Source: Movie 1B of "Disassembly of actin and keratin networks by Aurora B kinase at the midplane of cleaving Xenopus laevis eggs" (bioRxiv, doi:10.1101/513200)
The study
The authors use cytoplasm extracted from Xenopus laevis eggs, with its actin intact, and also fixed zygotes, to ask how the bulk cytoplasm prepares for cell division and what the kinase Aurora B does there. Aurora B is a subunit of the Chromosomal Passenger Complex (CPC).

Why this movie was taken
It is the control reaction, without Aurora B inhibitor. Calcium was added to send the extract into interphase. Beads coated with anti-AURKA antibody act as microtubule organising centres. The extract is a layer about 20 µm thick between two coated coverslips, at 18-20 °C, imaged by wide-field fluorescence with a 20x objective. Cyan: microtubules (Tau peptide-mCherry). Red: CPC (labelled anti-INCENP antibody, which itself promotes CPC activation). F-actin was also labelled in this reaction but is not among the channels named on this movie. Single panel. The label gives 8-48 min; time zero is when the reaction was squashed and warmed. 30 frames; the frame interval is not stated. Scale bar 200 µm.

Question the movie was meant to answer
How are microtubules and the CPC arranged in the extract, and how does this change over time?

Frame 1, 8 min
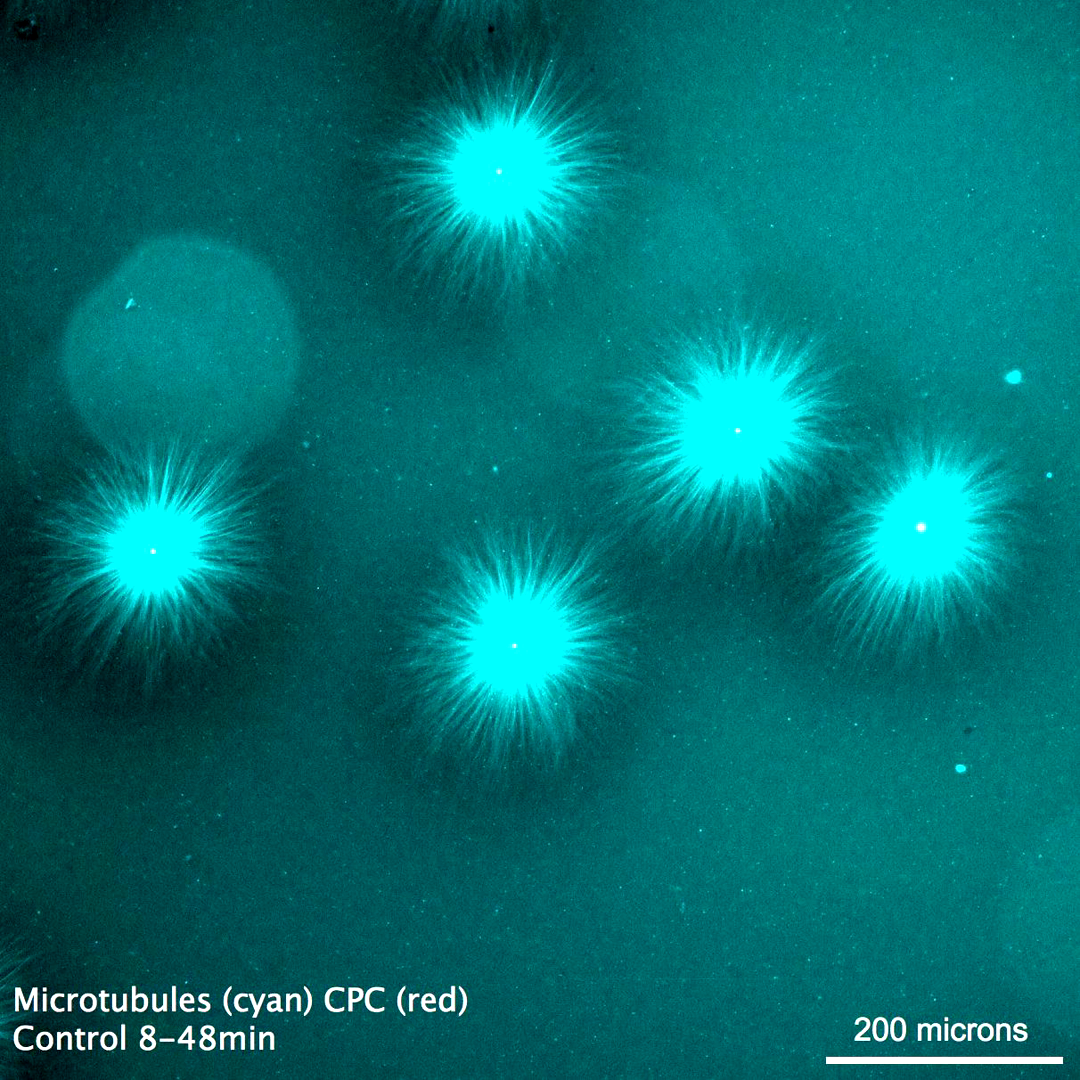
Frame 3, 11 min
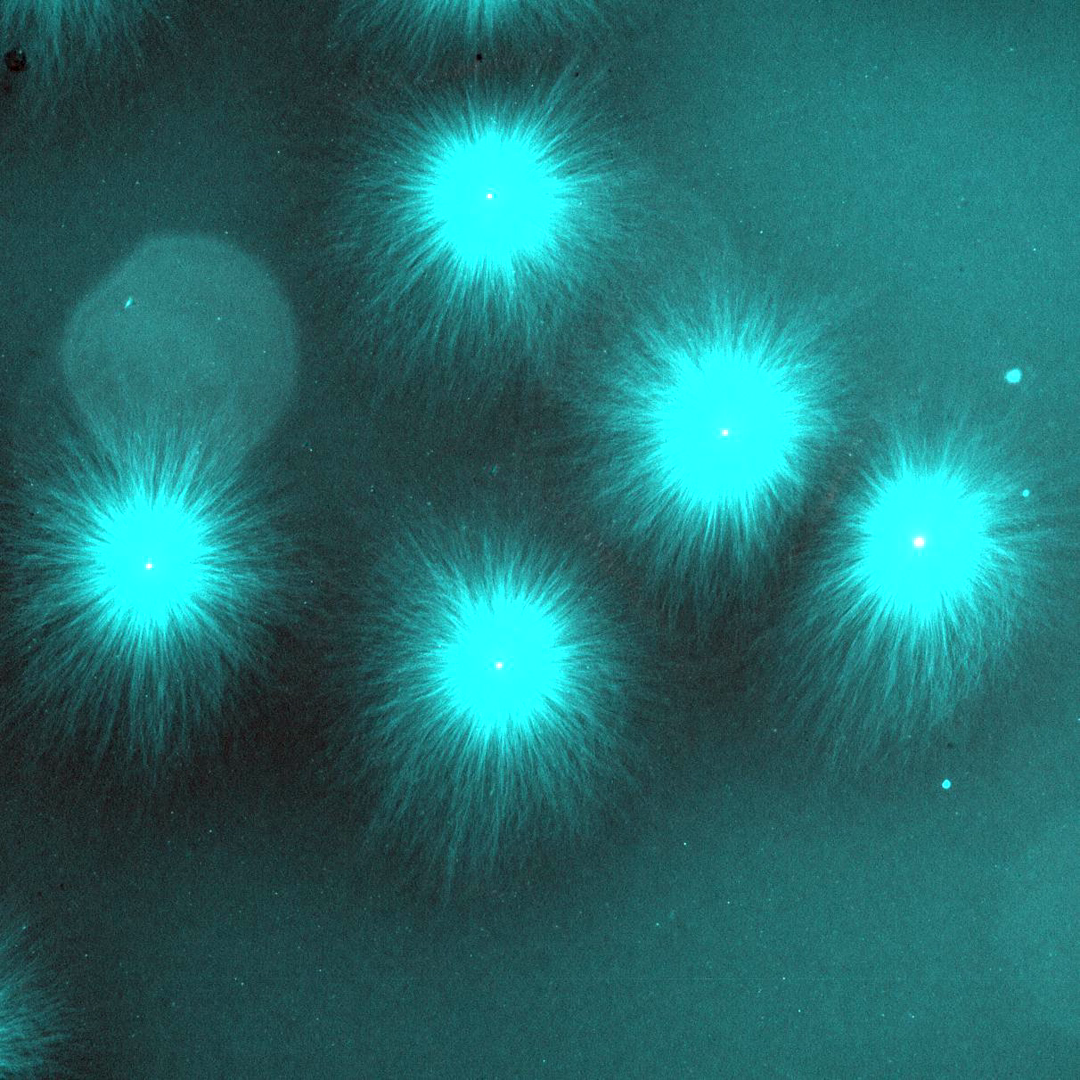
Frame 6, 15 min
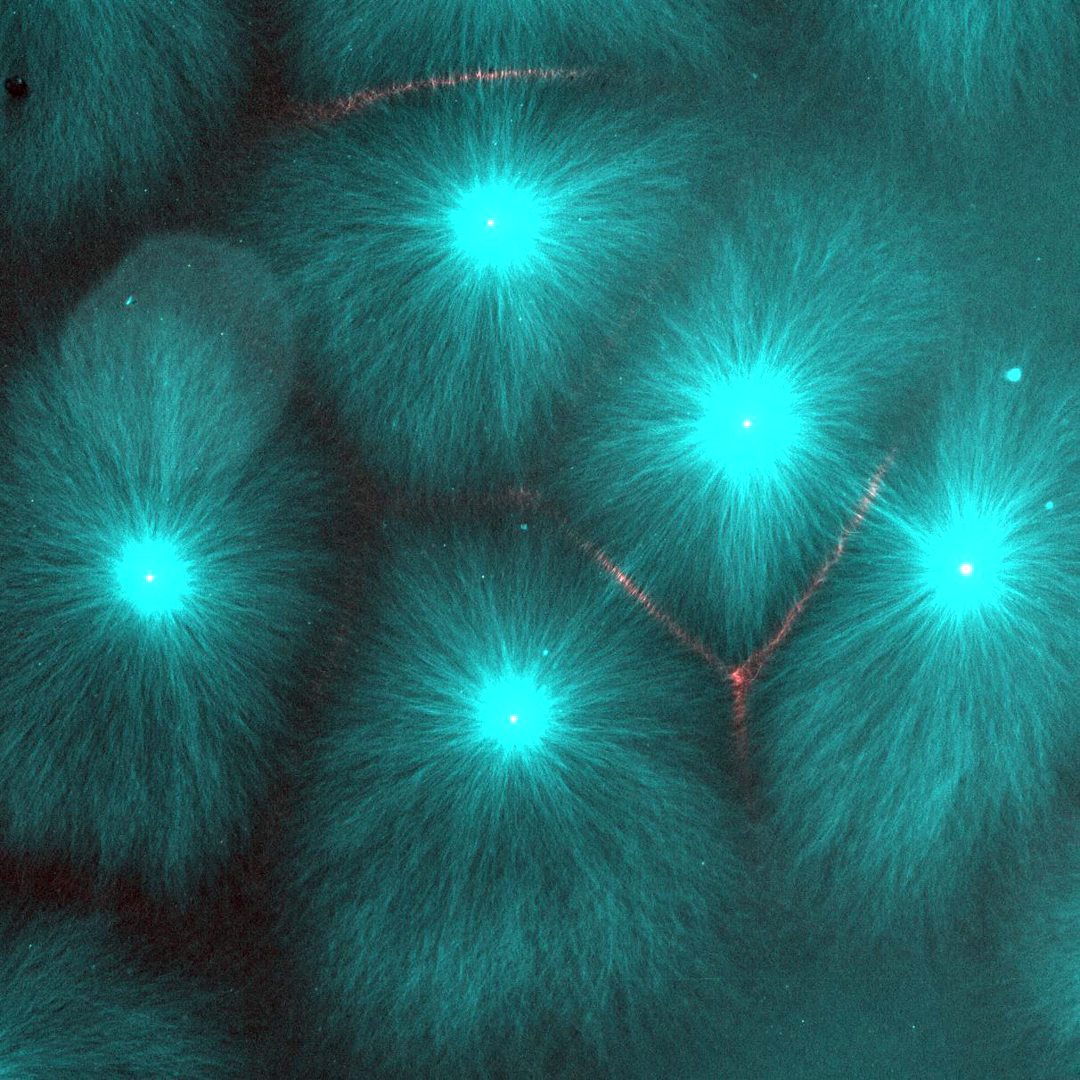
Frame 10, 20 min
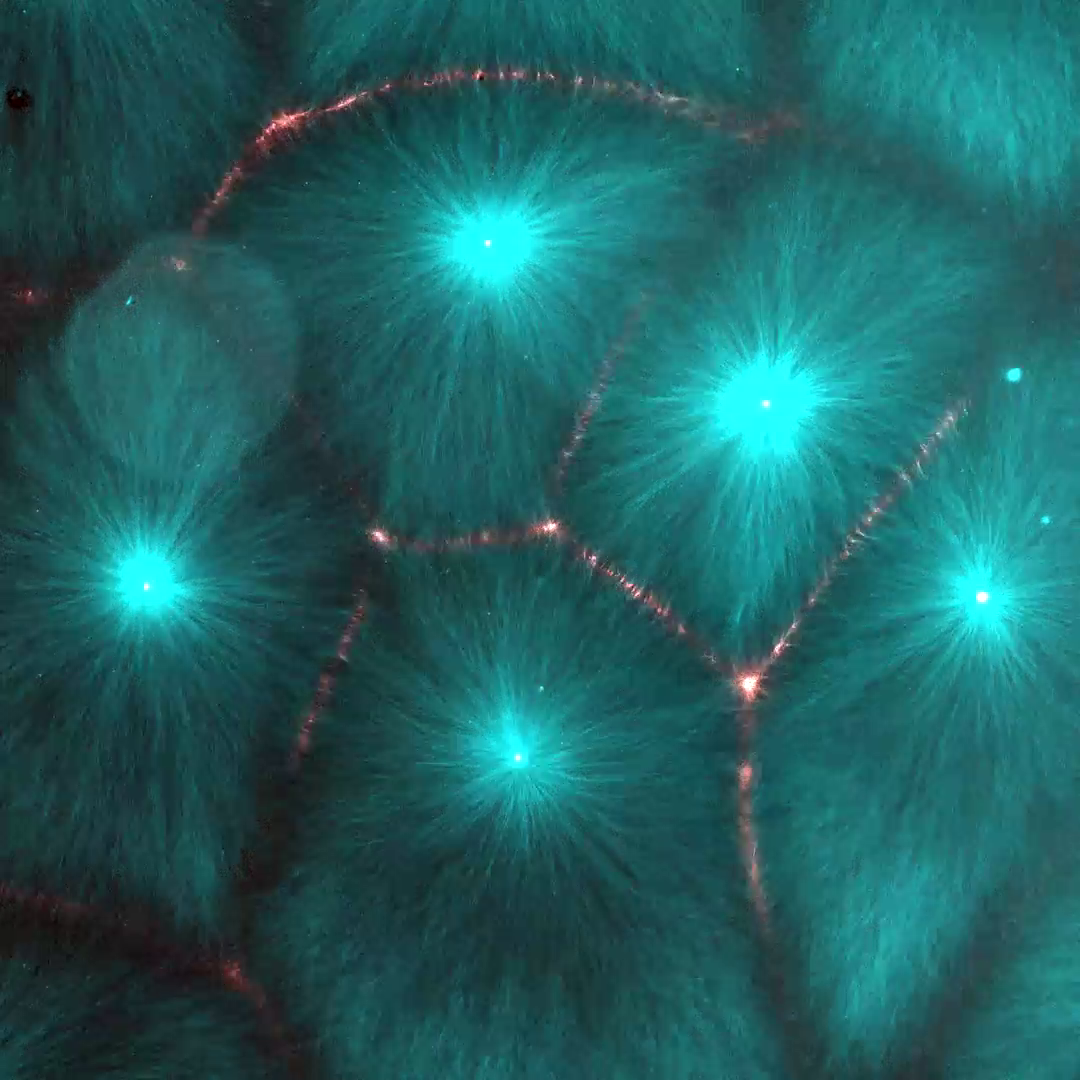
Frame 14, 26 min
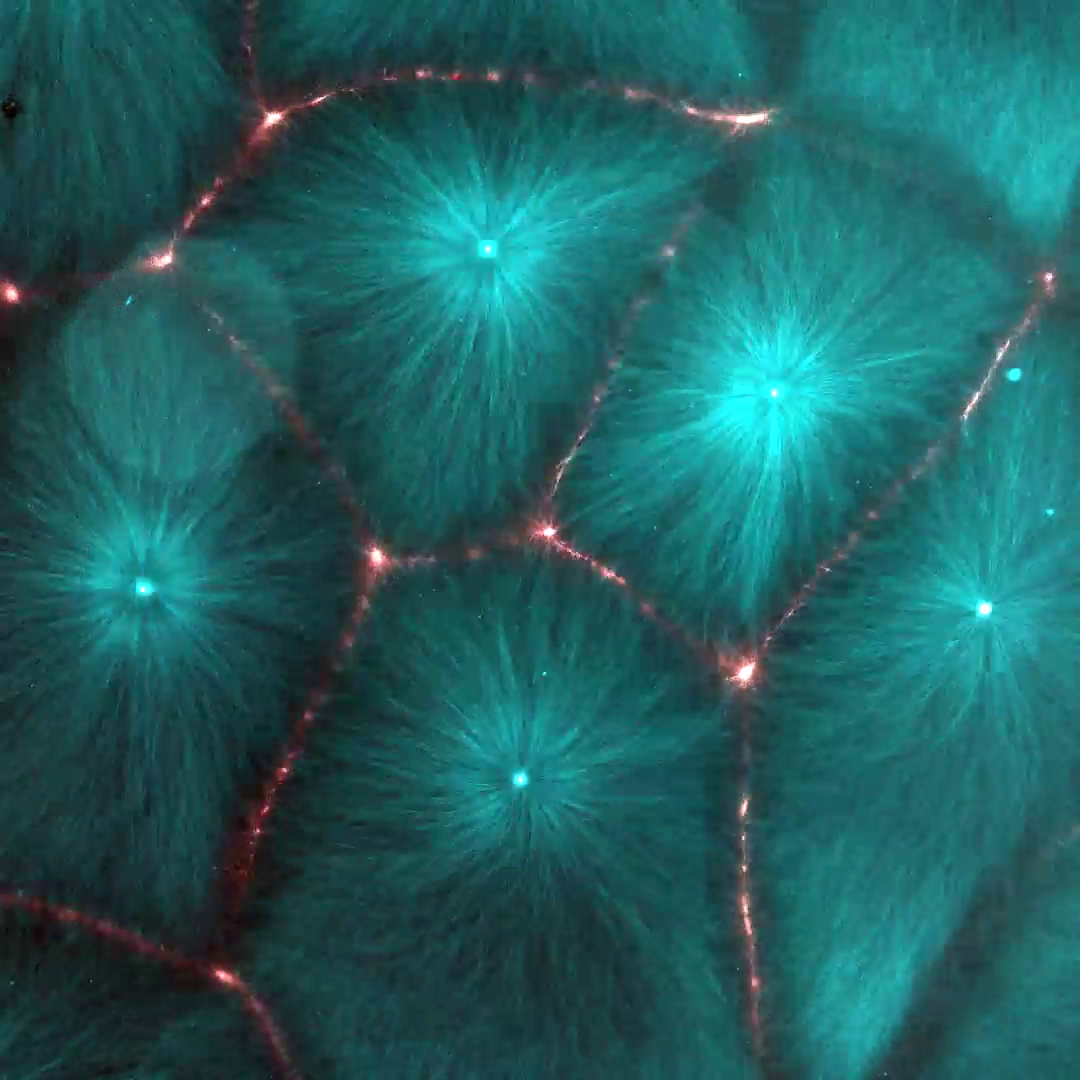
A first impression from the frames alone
Each bead drifts toward the middle of its own CPC-bounded territory, while most boundaries barely move. Frames: the lower bead moves about 140 µm away from the upper-lower and central-lower lines and ends roughly midway between its top boundary and the bottom of the visible territory. The upper bead moves about 75 µm away from its outer arc. The left and central beads also end near the middle of what is visible. Meanwhile the central-lower-right CPC junction stays within about 10 µm from 15 to 48 min. Inference: the motion may be better described as centring of each aster within a self-made compartment (like Lloyd relaxation, in which points move to the centroids of their Voronoi cells) than as pairwise repulsion. That would explain why upper-central spacing stays constant despite CPC on that line: both asters are moving to their own centres. Established knowledge: dynein and actomyosin move asters in such extracts. Caveat: the junction may stay fixed simply because its three beads retreat in a balanced way, since a rough equidistance estimate from the bead positions also predicts little movement there.

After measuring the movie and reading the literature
Asters move, but only one of two centres
In one field of frog-egg cytoplasm all five microtubule centres moved 46-142 µm, but only one of the two whose compartments are fully visible ended near the middle, so the movement is better described, tentatively, as the already published spreading-apart of neighbouring asters.

What could not be tested comes first. Only 2 of 5 territories lie wholly inside the field, neighbours are off-screen, and no other movie offers complete CPC compartments. A joint test of centring against neighbour repulsion was therefore impossible, and cause was not tested at all.

The movement itself is real: 5 of 5 beads travel, by 142 (lower), 111 (right), 76 (upper), 64 (central) and 46 µm (left), without stage drift. The junction between central, lower and right asters moves only 9 µm.

Two parts of the reading fail. Boundaries are not generally still: 4 of 6 junctions move 23-73 µm. And beads do not all centre: of the two measurable, the central bead ends about 10 µm from its centroid, but the upper bead stays 40-45 µm off from frame 5 to 30, because bead and territory shift down together. Its speed falls to mostly below 1 µm/min with the offset unchanged. Velocities do mostly point towards the centroid, which favours centring but is also expected from repulsion. Much of the travel, 51-79%, is done by about 20 min, before several CPC lines are complete.

Spreading-apart describes the field somewhat better: 8 of 10 pairs widen, and the two closest gain 98 and 167 µm. It is not a clean fit. The third closest pair narrows, the trend with starting distance is weak (r about -0.55, n = 7), equidistant points predict the size of junction movement poorly in 2 of 3 cases, and actin moves fully with only 1 of 5 beads. I rate this description at 60%.

Pelletier and colleagues published this tendency in the same system with proper neighbour tracking, assigning it to dynein and actomyosin; a recent preprint describes post-mitotic centring in compartments. The source paper shows this field in Fig 1A without measuring movement, and suggests softening may help centrosomes part. So the finding is ordinary for this system.

One lead remains. In two barasertib movies, 3 of 3 close pairs that I could follow still widen: 205 to 272 µm in 2B, and by 41% and 68% in Movie 4. The later paper says AURKB inhibition blocked MTOC movement, without data. Bulk flow is large in both, other 2B pairs are mixed, and the pairs were picked for closeness, so this is not a result.

Decisive test: large fields with complete territories, regressing velocity on centroid vector and neighbour distance together, with and without barasertib, after subtracting flow.

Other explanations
1. Centring on the CPC territory centroid (Lloyd-like) as main rule: ~15%. For: 1 of 2 complete territories ends centred; velocity mostly points along the offset in both (central cos 0.66-1; upper 22 of 25 steps at 0.56-1, 3 steps at 0.2, -0.55, -0.53). Against: the upper offset stays at 40-45 µm while speed falls from 4.5 to mostly below 1 µm/min. Direction alone cannot separate this from repulsion.
2. Repulsion needing CPC at each boundary: ~15%. Against: 3 of 3 followed close pairs widen in barasertib, where the source paper reports no CPC recruitment. For: other 2B pairs are mixed (of 6, three widen, two narrow, one is unchanged), and bulk flow there is large (a loose blob moves ~165 px). Boundary CPC intensity was not measured against bead speed: untested.
3. Passive bulk flow as main cause in 1B: ~10%. Against: beads go in different directions and two debris marks stay still. For: 4 of 5 beads have a downward component and one debris mark at the edge also moves down.
4. Drift, focus or display artefact: <3% for the motion; 1A and 1B tracks agree to 1-3 px for 4 of 5 beads.
5. Balanced retreat as the reason for the still junction: possible, but equidistance predicts 28 µm and 9 is seen.

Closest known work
PMC7759381 (opened; Pelletier et al. 2020), nearest: same extract, MTOCs and CPC probe. Delaunay-neighbour tracking: close MTOCs separate, distant ones approach, spacing becomes regular, networks co-move, zones roughly equidistant. Nothing in the main observation is left as new. Left over: no bead-to-centroid test in the passages read, and its unshown statement that AURKB inhibition completely blocked MTOC movement, which the barasertib pairs here do not obviously fit.
PMC13640693 (opened by keyword): actin-intact cycling extract; nuclei and centrosomes move apart and centre in compartments; AURKB fluidises the midplane.
PMC10911390 (opened by keyword): Drosophila explants; a single aster leaves the boundary towards the centre, pairs repel.
PMC12979205 (opened by keyword): only a reference-list hit, so it was not assessed.
PMC3698173 (abstract opening in search only): dynein cargo transport can centre centrosomes.

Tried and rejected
Bead tracking on summed channels failed (header offset); the lower bead was lost in checks, so its distances there are discarded for a check. Frame-by-frame watershed was erratic; the backward-propagated version is smooth but biased to the final outline in early frames, and leaks at the central-right edge. Auto-tracks in Movies 3A and 4 were wrong; Movie 4 pairs were re-measured from hand-guided positions. Phase-correlation PIV had outliers; template matching recovered a synthetic shift. A claim of strong actin co-movement at all beads was dropped.

